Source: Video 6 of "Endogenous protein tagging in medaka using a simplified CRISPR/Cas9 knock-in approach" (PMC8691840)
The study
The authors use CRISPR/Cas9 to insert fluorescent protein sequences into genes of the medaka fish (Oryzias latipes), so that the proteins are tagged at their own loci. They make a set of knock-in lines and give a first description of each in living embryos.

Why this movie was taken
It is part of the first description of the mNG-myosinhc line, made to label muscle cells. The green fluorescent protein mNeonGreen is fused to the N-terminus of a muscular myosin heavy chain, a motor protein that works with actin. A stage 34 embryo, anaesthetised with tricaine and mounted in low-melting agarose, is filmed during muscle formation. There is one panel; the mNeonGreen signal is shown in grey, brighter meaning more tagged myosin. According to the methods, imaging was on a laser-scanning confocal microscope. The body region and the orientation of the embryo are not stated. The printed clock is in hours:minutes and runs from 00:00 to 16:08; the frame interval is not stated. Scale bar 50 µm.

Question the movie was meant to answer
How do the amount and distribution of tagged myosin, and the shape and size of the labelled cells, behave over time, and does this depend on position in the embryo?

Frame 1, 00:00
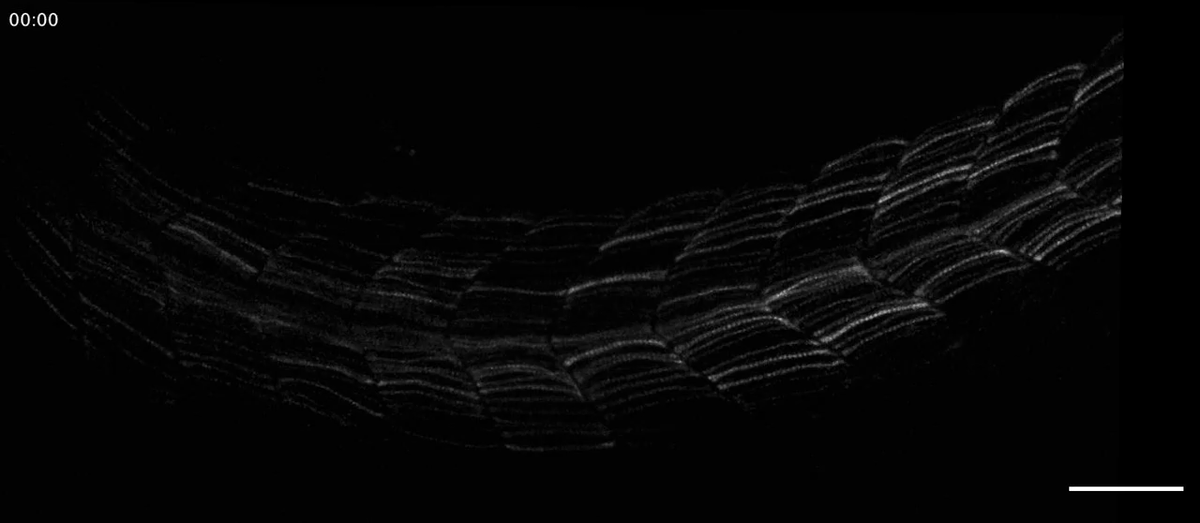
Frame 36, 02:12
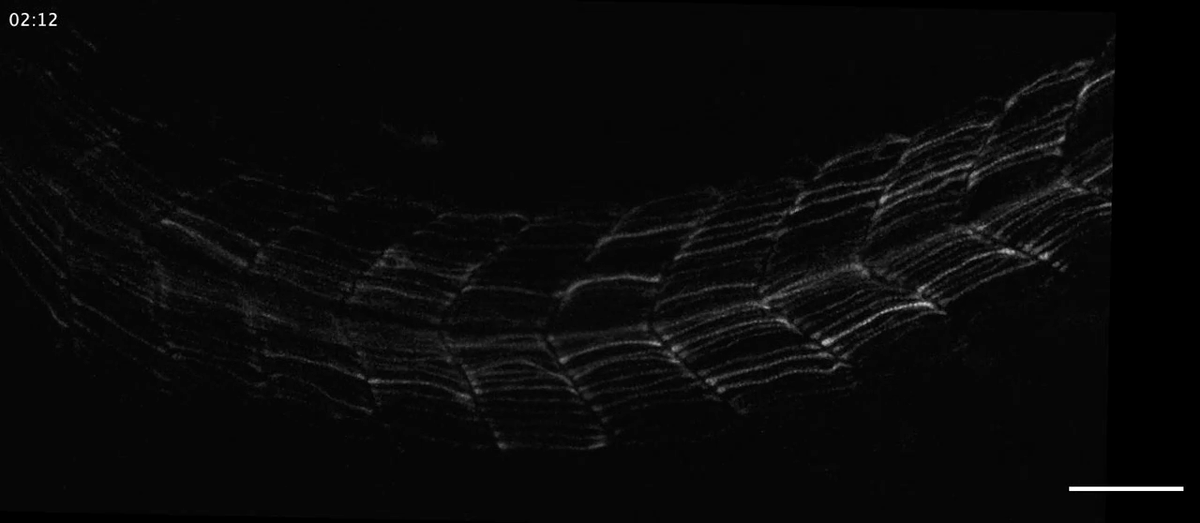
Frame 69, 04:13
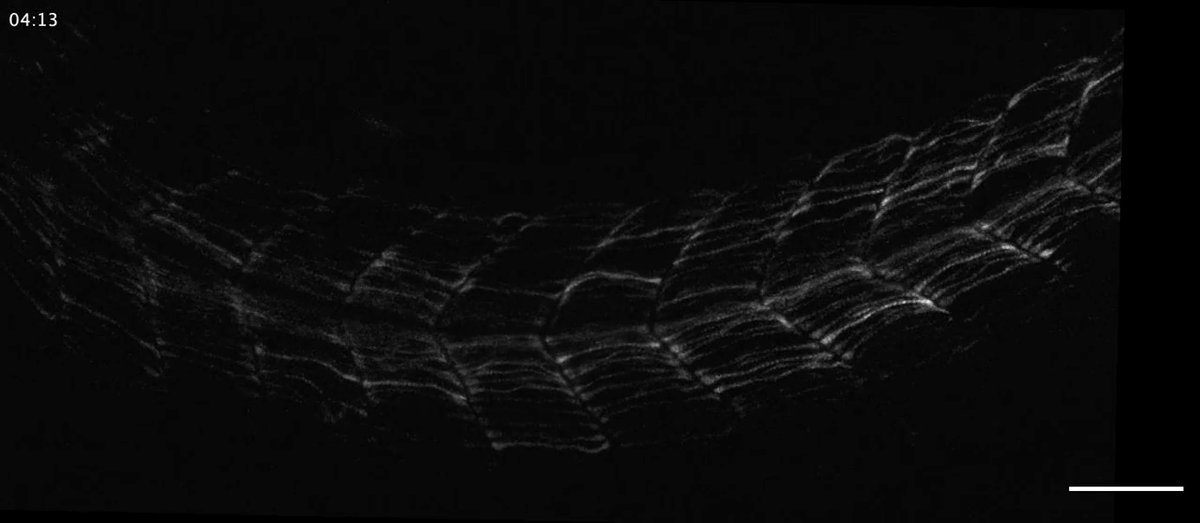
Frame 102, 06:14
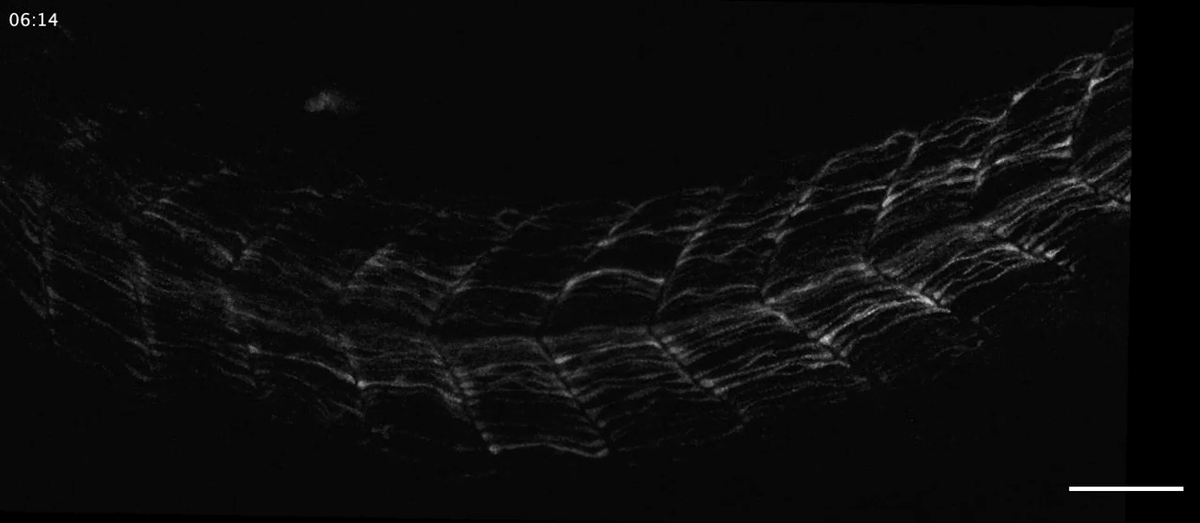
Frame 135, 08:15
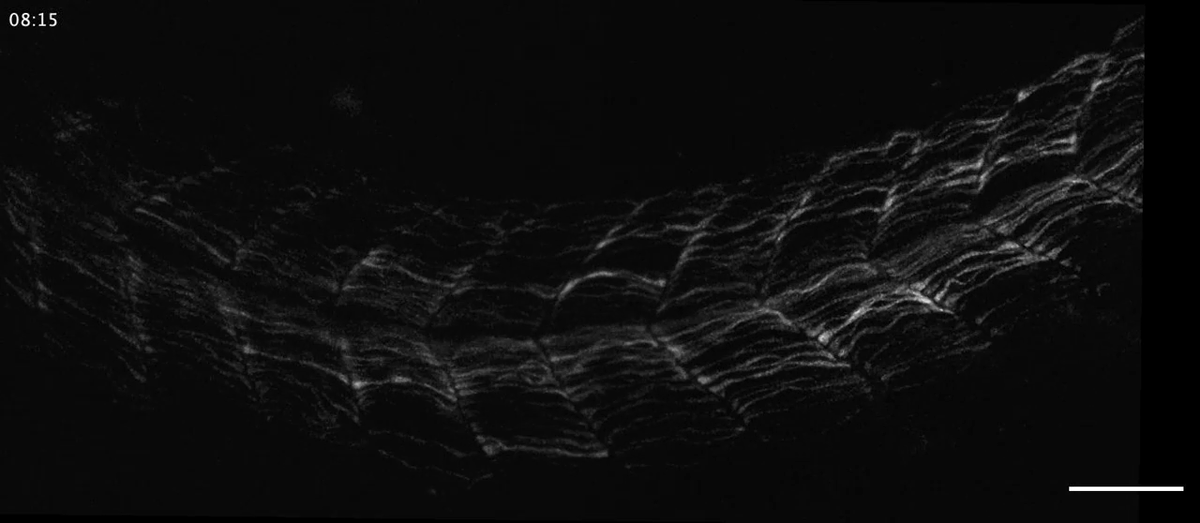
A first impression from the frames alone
Anchored fibres buckle as contour length outgrows myoseptal spacing. Initially smooth strands become wavy in all regions within about four hours without losing their attachments. The notes measure the bowed fibre at roughly a tenth longer along its contour by 16:08, with its ends only about 5% farther apart. Tricaine-induced wavy myofibrils are known in zebrafish, but excess contour length suggests a second component: fibres may lengthen independently of myotome spacing when active tension is missing. This would make swimming contractions a possible length-matching signal. Out-of-plane straightening could mimic the lengthening.

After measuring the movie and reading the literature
Idle muscle fibres outgrow their segments and buckle
In one anaesthetised medaka embryo, straight muscle fibres turned wavy over 16 hours although most of the gaps they span also grew; in the eight fibres followed, the repeating contractile units became closer together and apparently more numerous, but what causes this is untested.

What cannot be tested comes first. This is one embryo in two dimensions, with no undrugged control, no washout and no second movie of the line. Why the fibres buckle, and how they lengthen, is therefore inference.

What is seen: fibres that run smoothly between myosepta at the start become wavy while still ending at the septa. Orientation scatter rises from 10 to about 15 degrees in four to five hours, beyond noise and blur controls. The first reader's timing fits the field but not every fibre: the bowed fibre bends early, while four bright fibres are still straight at four hours. By 16 hours contour has outgrown chord in seven of eight fibres; the eighth, h, does not change. The septa are not generally pushed together: nine of twelve gaps widen and three stay flat. In seven fibres pooled, contour grows 22% and chord 16%.

The A-band pattern gives a partial version of the sarcomere count that the reader asked for. Spacing falls from 2.21 to 1.92 um, in eight of eight fibres, six with good agreement between frames. Longer fibres with a shorter repeat imply more sarcomeres, and uniform tilt or rescaling would cancel.

Several results weaken this. In the first four hours fibre d keeps about 26 sarcomeres and b shortens, so addition is not shown in the claimed window. Late striations are only about twice the offset control. A field-wide search does not confirm the fall. The contour/chord course is not monotonic, with tracing errors in e. Fibres e and f lie between landmarks that barely separate. Late strands may be replacements.

My reading is that myofibrils outgrow the septal gap, probably by adding sarcomeres that sit nearer slack length. Contraction as the missing length-matching signal remains untested; tricaine does not even paralyse medaka completely.

The source paper states buckling but makes it the driver of growth, without measurement. Its stills show wavy tail and straight trunk fibres.

The nearest paper, on zebrafish, already measured excess myofibril length over end-to-end length, and shorter sarcomeres, in paralysed embryos, with recovery. Left as new are a live course in medaka and a hint of serial addition under slack, which would contrast with tension-triggered division in Drosophila. It is a new case of a known kind.

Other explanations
(1) Septa pushed together (axial shortening, agarose confinement, contracture of neighbours): 0.07 in general; predicts falling gaps, while 9 of 12 rise and 3 of 12 are flat. Local sliding at the septa around e and f is not excluded. (2) Out-of-plane straightening or tilt: 0.1. Straightening would lengthen contour but raise spacing, which falls; tilt lowers both. Neither alone raises the count, but there is no 3D data. (3) Registration rescaling: under 0.05; it would move contour, chord and spacing the same way. (4) Replacement: late strands are newer, longer fibres: 0.25; new strands do appear and endpoints shift; not excluded. (5) Drug, light or tag toxicity as a contributor: 0.3, no control; continued brightening and lengthening argue against a dying embryo. (6) Normal regional growth: 0.2; the stage 40 still has wavy tail and straight trunk fibres. (7) Source reading that buckling drives growth: not tested by the authors; here chord growth (+16%) is much larger than the surplus that buckles (about 6%). Rivals overlap and need not sum to one.

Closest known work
NEAREST, opened: PMC4814503. Zebrafish held in tricaine 17-24 hpf, and immotile cacnb1 mutants. Same: wavy myofibrils; traced length 66.95 to 73.37 um with end-to-end 66.33 to 68.05 um under tricaine, 61.10 to 67.19 with 60.47 to 64.69 in the mutant; shorter sarcomeres at 5 dpf; recovery after washout. Differs: another fish and earlier stage, fixed embryos, no live following, no sarcomere count; the authors suggest longer actin filaments. LEFT AS NEW: a live course in one medaka embryo, and the suggestion of more sarcomeres in series. PMC12239948 (opened): Drosophila sarcomeres divide, proposed to be triggered by tension, at constant length near 2 um; here apparent addition comes with slack and falling spacing. PMC6405165 (opened): tricaine anaesthetises medaka incompletely, so full paralysis here cannot be assumed. PMC4121177 (opened): no passage on waviness, myofibrils or sarcomeres found. PMC4526548 and PMC3179478: abstracts only. Brennan 2005 and Lahne 2009 are known only as cited in PMC4814503.

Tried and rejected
Field-wide automatic striation search: recovers a 0.87x rescale on frame 1 (4.80 to 4.20 px) but loses the signal after about 4 h and does not confirm the fall in spacing. First orientation script failed and was rerun. Single-frame spectra of e and f at frame 264 peaked near twice the spacing; multi-frame averages used instead. Fibre h shows no rise in contour/chord and was left out of the time course because its left end moves most. Two extra late fibres (k, l) have no early counterpart and are not counted; k is weak (height 1.8). General septal compression tested by landmarks and rejected. Videos 5 and 9 opened as possible controls; unusable.

